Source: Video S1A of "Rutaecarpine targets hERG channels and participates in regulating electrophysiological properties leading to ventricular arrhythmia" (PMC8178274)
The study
The authors ask whether rutaecarpine (Rut), a plant alkaloid, affects hERG potassium channels in cultured cells and the electrical activity of guinea pig hearts. Animals in the Rut group were dosed at 25 mg/kg/day for 2 weeks and compared with untreated controls.

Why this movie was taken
It is one of a pair (S1A, S1B) of optical recordings cited in the section on ventricular fibrillation (VF) dynamics, where VF was induced by pacing. The heart was removed, perfused through the aorta, given blebbistatin to stop motion and stained with the voltage-sensitive dye RH237. The camera ran at 2000 frames per second. There is one panel: a false-colour map within the outline of the heart on black. Colours are derived from the voltage signal, but no colour key, scale bar or clock is given, and the playback rate is not stated. The caption does not say whether S1A is control or Rut; control is likely from the order, but unsure.

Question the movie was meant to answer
How does electrical activity spread over the heart surface over time, and how regular are its pattern and direction?

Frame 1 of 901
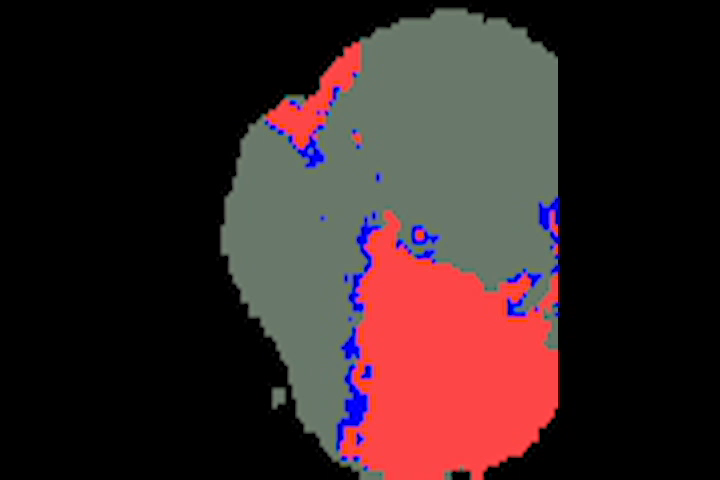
The heart muscle here is a sheet of electrically coupled ventricular myocytes. Each cell fires when sodium channels open and passes current to its neighbours through gap junctions, then stays refractory until potassium currents repolarise it. In guinea pig ventricle, known repolarising currents include IKr, carried by hERG-type channels, and IKs. They help set action potential duration, and so how soon tissue can be re-excited. Normally a beat sweeps the ventricles once and dies out in refractory muscle. In VF, waves re-enter recovered tissue and keep circulating. The recording asks how regular that spread is, with RH237 reporting membrane voltage and blebbistatin blocking contraction without stopping excitation.

At this instant the myocardium is sorted into two large territories rather than acting in unison. One is continuous and fills much of one end of the heart, while most of the rest shares another class. Each class is one flat value with nothing between, which graded membrane voltage would not give, and the study's companion recording opens with the same three values. The map is therefore probably a calculated quantity whose first point has no history behind it, so it may only sort myocytes by which side of a threshold they sit on. Neither territory can yet be called depolarised or resting. The narrow, ragged band of a third class along one long flank, and the small patches at the margins, may be signal close to that division rather than wavefronts. Without a colour key, one frame cannot give direction or prove re-entry.

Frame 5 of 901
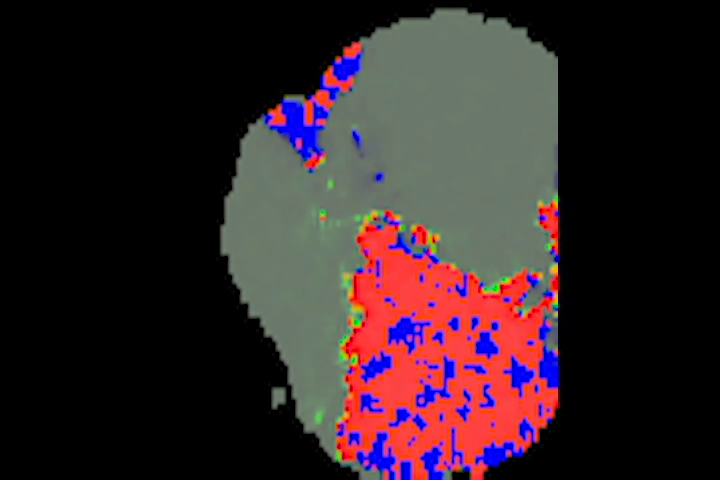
The active territory stays where it was, so most of the myocardium neither fires nor recovers visibly in this interval, which spans a single step of the recording. What changes is mainly inside the territory. Its formerly uniform interior breaks abruptly into scattered patches of a second signal class, with no front crossing it. Coupled myocytes would not normally repolarise in such isolated, angular islands, and the companion recording breaks up in the same way at the same moment. These are therefore very unlikely to be new wavelets or early repolarisation. More likely, local voltage is changing so little that the calculated value tips across a display boundary.

The ragged band on the long flank has largely joined the territory's main class, with a thin fringe of new intermediate values outside it. A similar fringe marks parts of the other border at the same moment, and these are the first graded values on the map, so they do not show an advance into neighbouring muscle. The small marginal patch becomes mixed in the same step, so it too may be noise. No re-entrant circuit is evident yet.

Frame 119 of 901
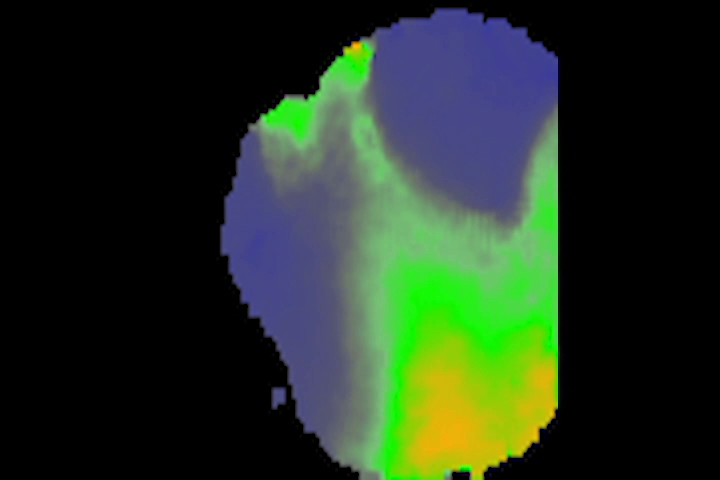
The myocardium moves through one ordered electrical cycle, with different regions at different stages of it. The large territory passes smoothly through a series of signal classes. Its flank and the border facing the opposite lobe go first, while its core at the far end goes last, so the lag runs inward across coupled tissue. The lobe and outer flank meanwhile drift from the intermediate class to a slightly later one, but only over a small part of the series.

Most of the scattered islands merged into the territory before this progression began. They therefore probably marked a wrap point in a cyclic, phase-like map, where the last class of a cycle meets the first. The classes then give position in a cycle rather than voltage itself. Gradual change over a broad gradient could reflect staggered repolarisation, but phase mapping also smooths a fast upstroke.

Abrupt class contacts along the lobe's border vanish by the end, so any wavebreak there was brief or only weak edge signal. The pattern is graded and coherent, with no rotor visible.

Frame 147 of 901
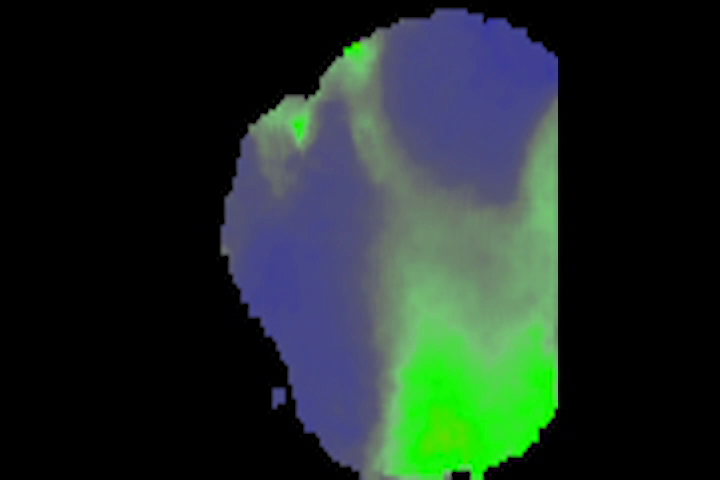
The myocardium keeps moving through the same cycle, and the late phase closes in on the core. Myocytes at the far end are still the last to change, moving smoothly through successive signal classes, while the class already held by the outer flank widens inward beside them. No new front cuts across the core. This steady progress over a broad gradient is compatible with staggered repolarisation, to which IKr could contribute, but the map does not say which classes are depolarised, and phase processing or smoothing could look similar.

The flank's most extreme zone also shifts inward, and tissue at its outer rim drifts slightly back toward intermediate values. That rim may be starting its next cycle, but the change is faint.

The lobe behaves differently: its territory shrinks slightly as its border drifts to intermediate values. My earlier picture of it drifting onward in one shared sequence therefore looks weaker. The lasting curved border may be anatomical, perhaps an atrial boundary. No rotor or wavebreak appears.

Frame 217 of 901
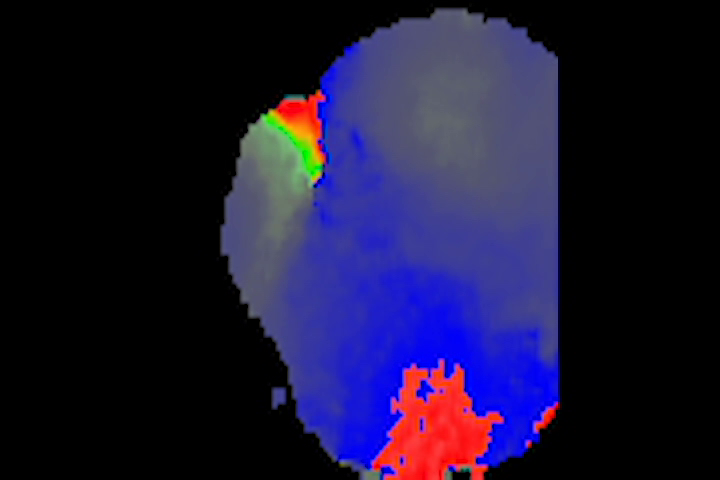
The orderly cycle breaks up as two small regions stop following their neighbours. Core myocytes at the far end, which had been advancing slowly, reverse through their recent signal classes. This switch starts along the flank-facing edge and sweeps quickly across the core, while surrounding muscle continues forward. One guess is that current from the flank re-excited incompletely recovered cells, although a weak, noisy signal could also turn the phase back. The core's final ragged edge is probably only a wrap point, where neighbours differ little.

At the notch on the heart's margin, a patch reverses earlier, then enlarges toward the outer flank behind a narrow, graded front. Nearly all classes converge at its inner tip, as expected at a phase singularity, the possible pivot of a re-entrant wave. Full rotation is not shown, and edge signal may contribute.

The lobe's curved border has dissolved, so my suggestion of a fixed anatomical boundary looks weaker.

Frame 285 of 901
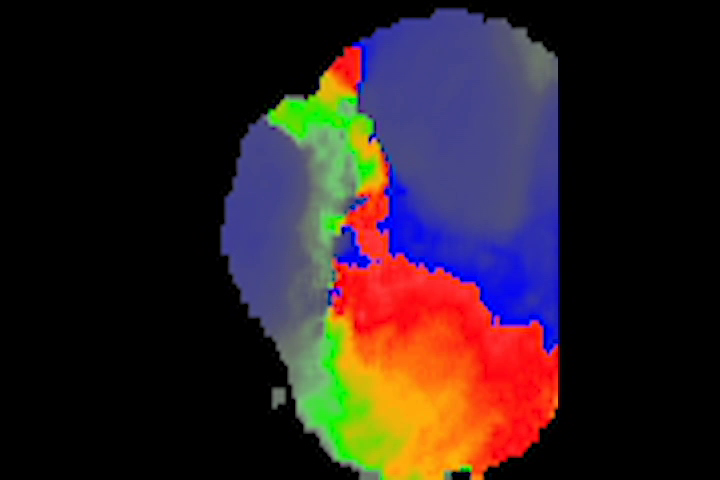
A broad wave now travels through the ventricular muscle from the far end toward the lobe. The core's new class spreads slowly at first, then widens quickly, and successive classes follow in order behind it, most advanced at the flank-side margin. So coherent a sequence makes noise unlikely and fits myocytes re-exciting one another through gap junctions. The far-end myocytes that turned back started this wave without first completing their last cycle, while their neighbours had moved forward to the same point. The ragged leading edge and the islands it absorbs still look like wrap effects.

The notch wave also extends down between flank and lobe and has just met the core's wave. Classes converge at its inner tip and again at the core wave's flank-side end, in opposite order around each point, and the two points approach each other along the flank. That is the layout of a counter-rotating pair, which could cancel on meeting, but neither completes a turn here.

The lobe lags, changing only gradually, perhaps because it is still recovering.

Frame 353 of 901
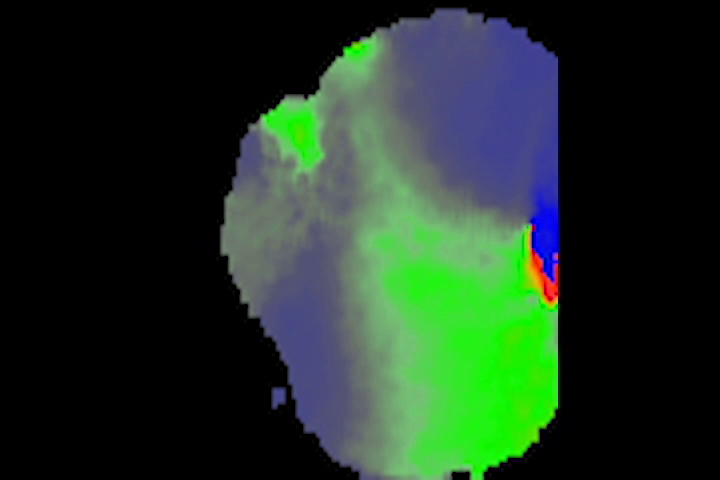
The core wave and the notch wave fuse into one activation, and the paired convergence points along the flank disappear early in this interval. That fits two counter-rotating singularities meeting and cancelling before either turned visibly. Fused tissue then consumes the strip before the lobe, while core myocytes pass smoothly through successive classes, first beside the flank and last toward the opposite margin.

The wave does not enter the lobe. Its front stalls along the lobe's curved border, where the sharp contact fades into a gradient, and the lobe itself drifts back only slightly. Block in refractory myocytes is plausible, but the return of this curve makes a fixed or anatomical boundary more credible than I judged.

At the border's far end, all classes still converge at a nearly stationary tip as a shrinking front slides toward the cut-off margin. This may be a surviving pivot, but its full circuit lies unseen and edge signal could contribute. The upper outer flank drifts back toward intermediate values without a new front.

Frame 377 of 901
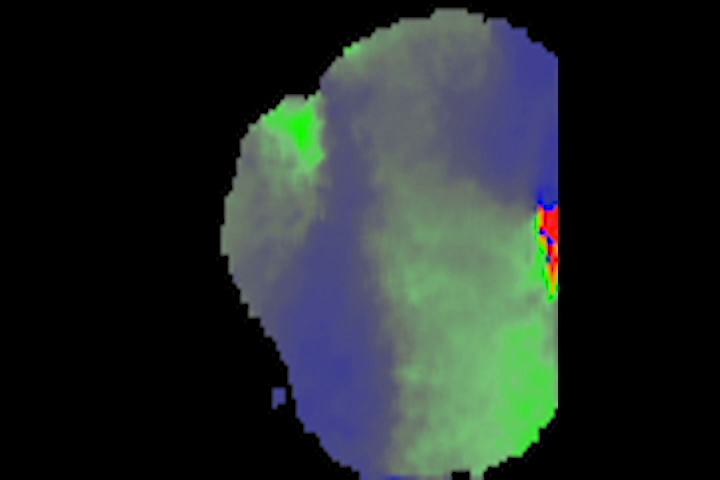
The fused wave has passed, and the core myocytes now move together through the later part of their cycle. The flank still leads: its most advanced class widens into the core and also extends up to the notch, between the outer flank and the lobe, while the core along the opposite margin lags. This graded sequence with no new front is compatible with staggered repolarisation, although no individual current is reported here and phase smoothing could look similar.

The lobe drifts the other way, back toward intermediate values, starting on its notch side. No sharp front enters it, so weak signal or electrotonic current from neighbouring cells is likelier than a propagated beat. Its curved border fades because both sides converge, so that curve alone does not show an anatomical barrier.

At the cut-off margin, the small late-phase patch flips into the cycle's first class, starting from its core-side and outer edges. Classes still converge nearby, which is compatible with a persistent pivot, but the scattered islands suggest a phase wrap and no full rotation is visible.

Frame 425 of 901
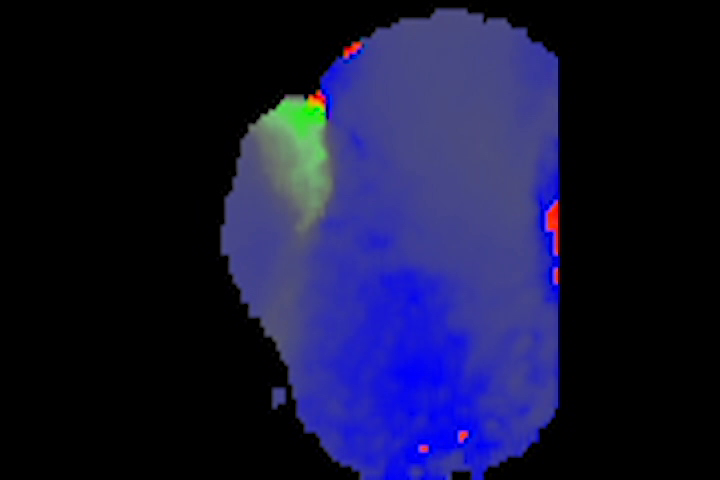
The ventricular muscle draws into near-synchrony late in its cycle, closest about midway through this interval. Core myocytes catch up with the flank, losing their earlier classes gradually and last along the opposite margin, with no new front. This is compatible with completion of staggered repolarisation, though phase processing could contribute. The lobe now levels to a similar phase and its curved border disappears. Its brief backward drift resembles the shallow dip it made just before the previous wave, so it may be tied to the beat rather than random.

The leading site shifts. A small focus on the flank side of the core becomes most advanced, then widens through the core while the flank's outer edge drifts back. Two tiny first-class spots at the far end may be early next-cycle activation or wrap noise.

Beside the notch, outer-flank myocytes stay out of step, and their lagging wedge extends downward. Nearly all classes converge at the notch again, a possible pivot without visible rotation. At the cut-off margin, the first class vanishes and returns, which favours wrap noise over the persistent pivot I suggested.

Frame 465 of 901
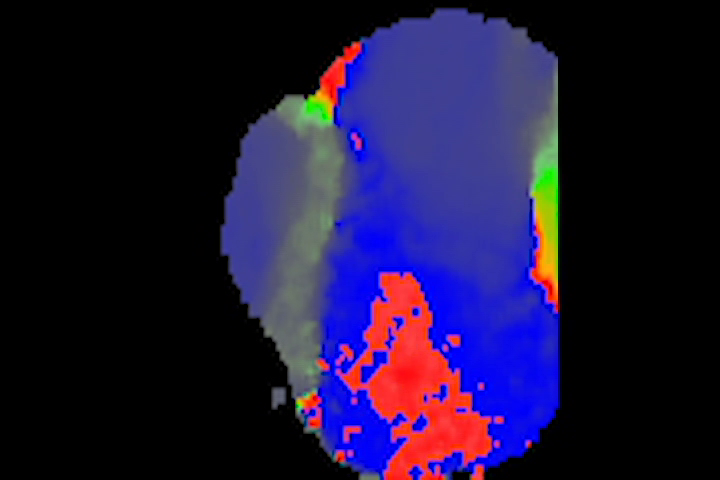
The ventricular muscle begins its next cycle, from more than one place. Core myocytes enter the first class at two sites, the flank-side focus and the far end. Both patches grow slowly, join, then spread quickly toward the lobe. Because tissue just outside is already at the cycle's last class, the ragged edge and islands are mainly a phase wrap. This spread probably reflects nearly synchronous readiness or early depolarisation rather than cell-to-cell conduction alone.

At the cut-off margin, the first class persists, pushes inward and is followed by successive classes in order. That favours a real wave entering from unseen muscle, so I withdraw my wrap-noise reading there. Classes meet at its inner upper tip, a possible pivot without visible rotation.

The notch's first class creeps up the lobe's margin. Its wedge fades while an intermediate band extends down the flank, ending in a small mixed-class patch beside the core. The core and notch waves remain separate, and most of the lobe has not joined.

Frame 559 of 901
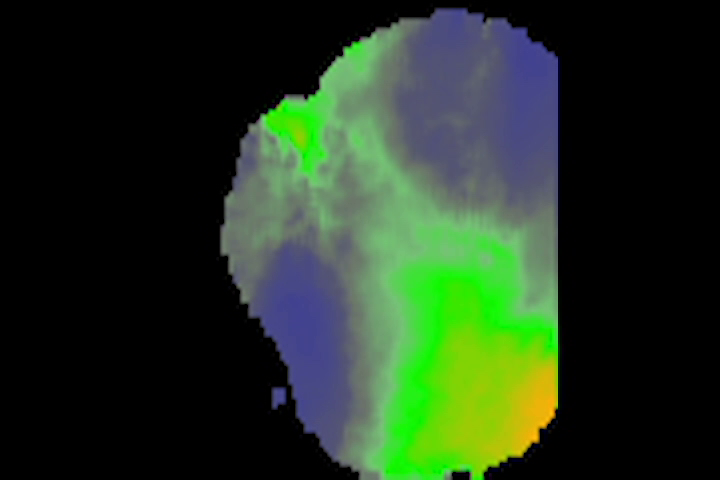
The ventricular muscle runs through a second activation, again flank side first and with the corner by the cut-off margin last, so the rhythm looks fairly organised. Its direction is turned, however. The first wave reached the far end before the lobe side, whereas this one ages along the lobe-facing flank before the far end. The notch wave runs down the lobe's border and fuses with the core wave, and the wave from the cut-off margin joins soon after, trapping a shrinking pocket of late-phase tissue. Such merging is expected because each wave meets refractory muscle behind the other.

The front again fails to enter the lobe. Its sharp edge fades into a gradient, making a lasting difference in excitability, refractoriness or signal there more likely. A small front from the notch also creeps into the upper outer flank and dissolves, compatible with block or weak signal.

When the pocket closes, the convergence points at its ends vanish, and none remains clear by the end. This argues against the persistent pivot I suggested at the cut-off margin, though a circuit out of view remains possible.

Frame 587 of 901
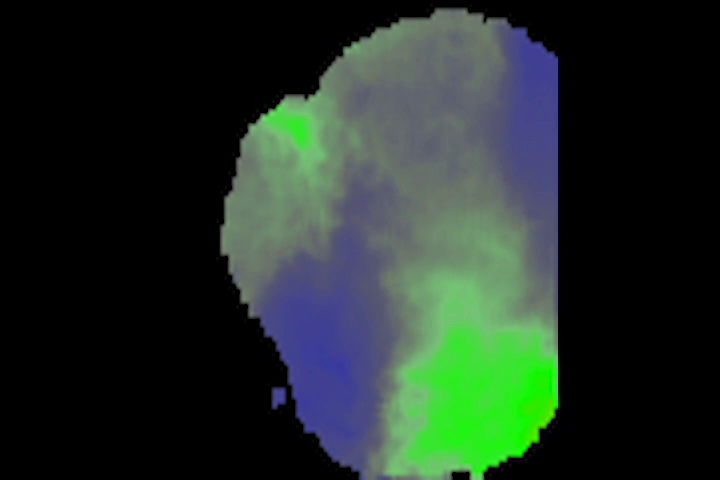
The ventricular myocytes pass steadily through the later part of their second cycle, again flank side first. The flank's most advanced class widens into the core and climbs between the outer flank and the lobe. Core cells beside the lobe follow, and the corner at the cut-off margin lags most. The smooth gradient, with no new front, is again compatible with staggered repolarisation, and the flank's repeated lead suggests a stable regional difference in activation time or action potential duration.

On its notch side, the lobe drifts back toward intermediate values, as it did at this stage before. This recurrence supports beat-linked electrotonic current or scattered light from neighbouring muscle. The lobe's cut-off side stays late, and that phase extends toward the core.

No early-class patch appears at the cut-off margin this time, and no clear convergence point forms, so a persistent pivot there remains unsupported. The notch still lags, but its patch shrinks.

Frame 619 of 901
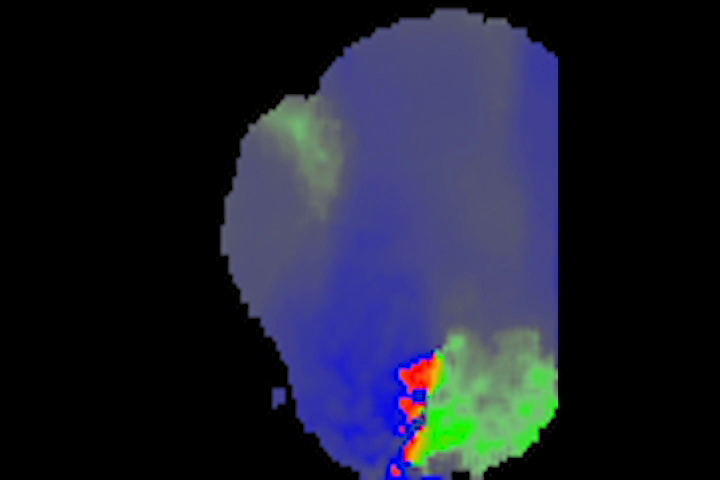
The ventricular muscle finishes its second cycle unevenly, and a third begins where recovery is most out of step. Flank, lobe and most outer-flank myocytes settle late in the cycle, while core cells in the cut-off corner lag and the notch keeps a fading wedge.

Where the advanced flank meets the lagging core, the first class appears as a speck at the far-end margin, then at an upper site. It extends along the contact and widens into the core, but its flank-side edge hardly moves. Core cells beside it turn back through recent classes, as before the first wave. Re-excitation of incompletely recovered myocytes by more advanced neighbours is plausible, though weak signal could also turn phase backward.

Nearly all classes meet at the patch's upper tip, a candidate phase singularity, but no rotation is visible. The second cycle began from near-synchrony with almost no reversal in this muscle, so this onset skips back to the first one's pattern. That could be the start of a two-beat alternation, but it is too few cycles to say.

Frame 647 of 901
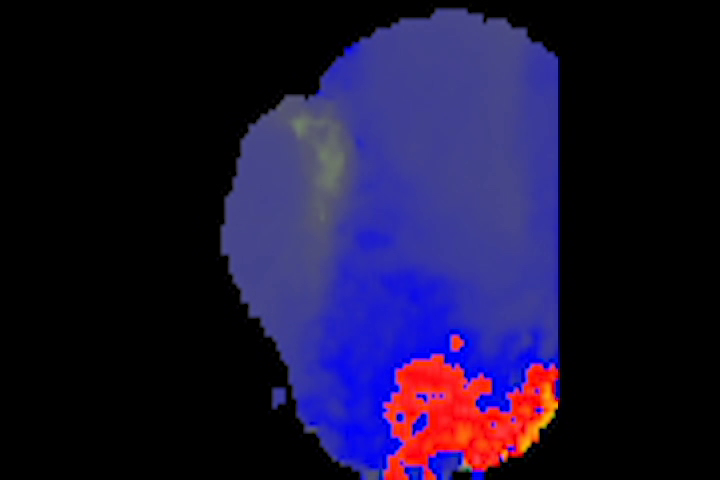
The lagging corner of the ventricular core turns back instead of completing its second cycle. The reversal sweeps from the advanced flank toward the cut-off margin, with myocytes retracing their recent classes into the first one, the outermost rim last. Core cells nearest the lobe split: some join this patch, while others continue forward with the flank and lobe into the last class. Since the core reversed similarly before the first wave, random noise is less likely. Early re-excitation by more advanced neighbours is plausible, though a shallow repolarisation could also make calculated phase run backward.

The convergence point I flagged as a candidate singularity shifts along the core's lobe-side border toward the cut-off margin, then disappears without visible rotation, weakening that reading. The patch now borders mostly last-class tissue, so its ragged edge and holes are mainly a wrap between nearly matched cells. The reversal has thus brought the core close to synchrony with its surroundings, and no broad wave has left it. The notch's wedge fades forward, without the reversed patch seen there before the first wave.

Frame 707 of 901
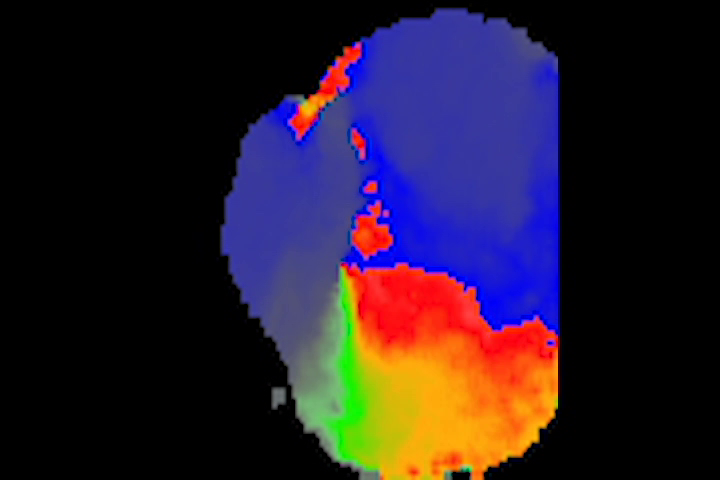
The core's third activation now becomes a broad wave, so the reversal I described was a prelude to a beat rather than a failed one. The first class expands slowly, then at the flank-side edge new first-class patches join it, and the front sweeps quickly toward the lobe. Core myocytes follow through successive classes, again flank side first, which fits regenerative spread through gap junctions.

The flank splits. A small patch at its far-end margin passes rapidly into mid-cycle classes, while tissue above it drifts back from its late class without a first-class front. This second change could be electrotonic current or mixed signal. Core and flank meet in a steep gradient, where all classes converge at its upper end. That candidate singularity climbs toward the notch, but no full turn is visible.

The notch's first class returns and spreads along the margin. Isolated first-class patches along the lobe–flank contact partly bridge it to the core wave, perhaps marking near-threshold tissue or wraps. Most of the lobe again stays out.

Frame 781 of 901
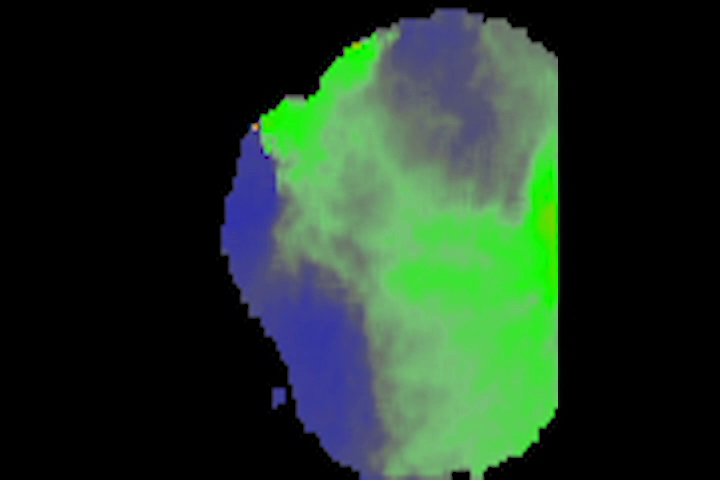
The ventricular core completes its third activation and returns to the familiar sequence, flank side first and cut-off margin last. The isolated patches along the lobe–flank contact grow, join and age in order, linking the core wave to the notch wave, so they were probably excited tissue rather than mere wraps. Fusion leaves transient mixed islands in the upper flank, perhaps uneven excitation or weak signal. As the waves join, the singularity I had followed toward the notch is lost without a visible turn, so sustained rotation remains unsupported.

The front presses up to the lobe, while first-class activity climbs the cut-off margin beside it. Again the sharp edge stalls and fades into a gradient as the lobe drifts backward from its sides, leaving a narrowing late-phase region. Recurrent block, with electrotonic current or scattered light from active neighbours, is plausible. The notch wave stalls similarly at the upper outer flank. The far-end flank has reached late phase, so core muscle again trails it, consistent with staggered repolarisation.

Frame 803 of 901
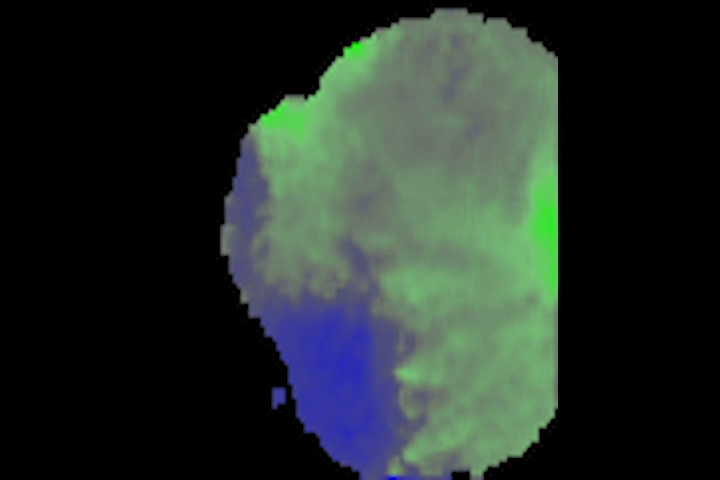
The ventricular core moves smoothly into the later part of its third cycle, while the muscle around it falls out of the usual order. Early classes fade across the core without a new front and persist longest at the cut-off margin and notch, which is compatible with staggered repolarisation, although the phase map cannot name the current responsible.

The lower flank leads, and its late phase edges into the core. The contact turns ragged, with a few core patches holding an earlier class while their neighbours advance. This may reflect local differences in action potential duration, although noisy phase could do the same. An earlier re-excitation began at such a contact, but none is visible yet.

The upper outer flank drifts backward from late phase, starting at its edges, so the late class does not climb to the notch as it did in previous cycles. The lobe also drifts back to match the core, erasing their border. Without a front, electrotonic current or scattered light remains likelier than propagation. No convergence point is evident here, and regional order repeats only partly.

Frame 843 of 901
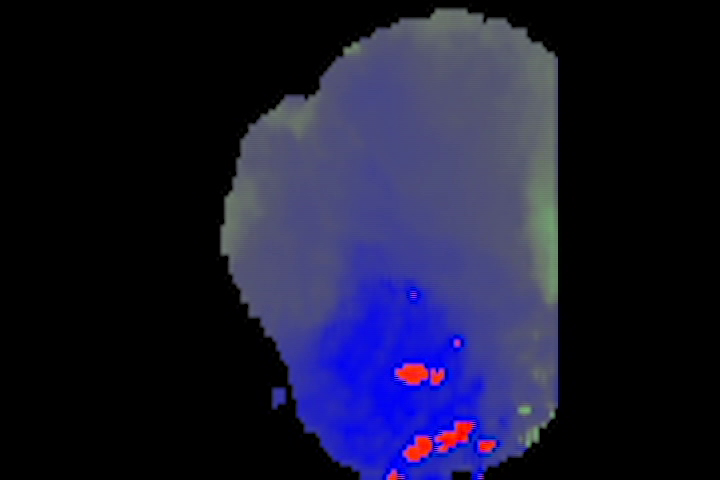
The core nears the end of its third cycle by two opposite routes. Most core myocytes move forward, joining the flank's last class without a sharp front, which fits continuing staggered repolarisation. The few patches that lagged along the core–flank contact instead retrace their classes into the first one, each starting at its flank-facing tip. They stay small and separate, and two specks turn the same way later.

Because each island reverses alone and none spreads beyond its patch, my suggestion of re-excitation by advanced neighbours looks weaker. Weakly modulated myocytes, or mixed signals from them, could make calculated phase run backward, while failed local excitation remains possible. The islands end beside last-class tissue, so their sharp outlines mostly mark a wrap. Classes converge beside them only briefly, without rotation.

The lobe and inner upper flank now advance late, so the usual order was delayed more than lost. The cut-off margin and notch still lag, while the outermost flank drifts back. No fourth broad wave has begun.

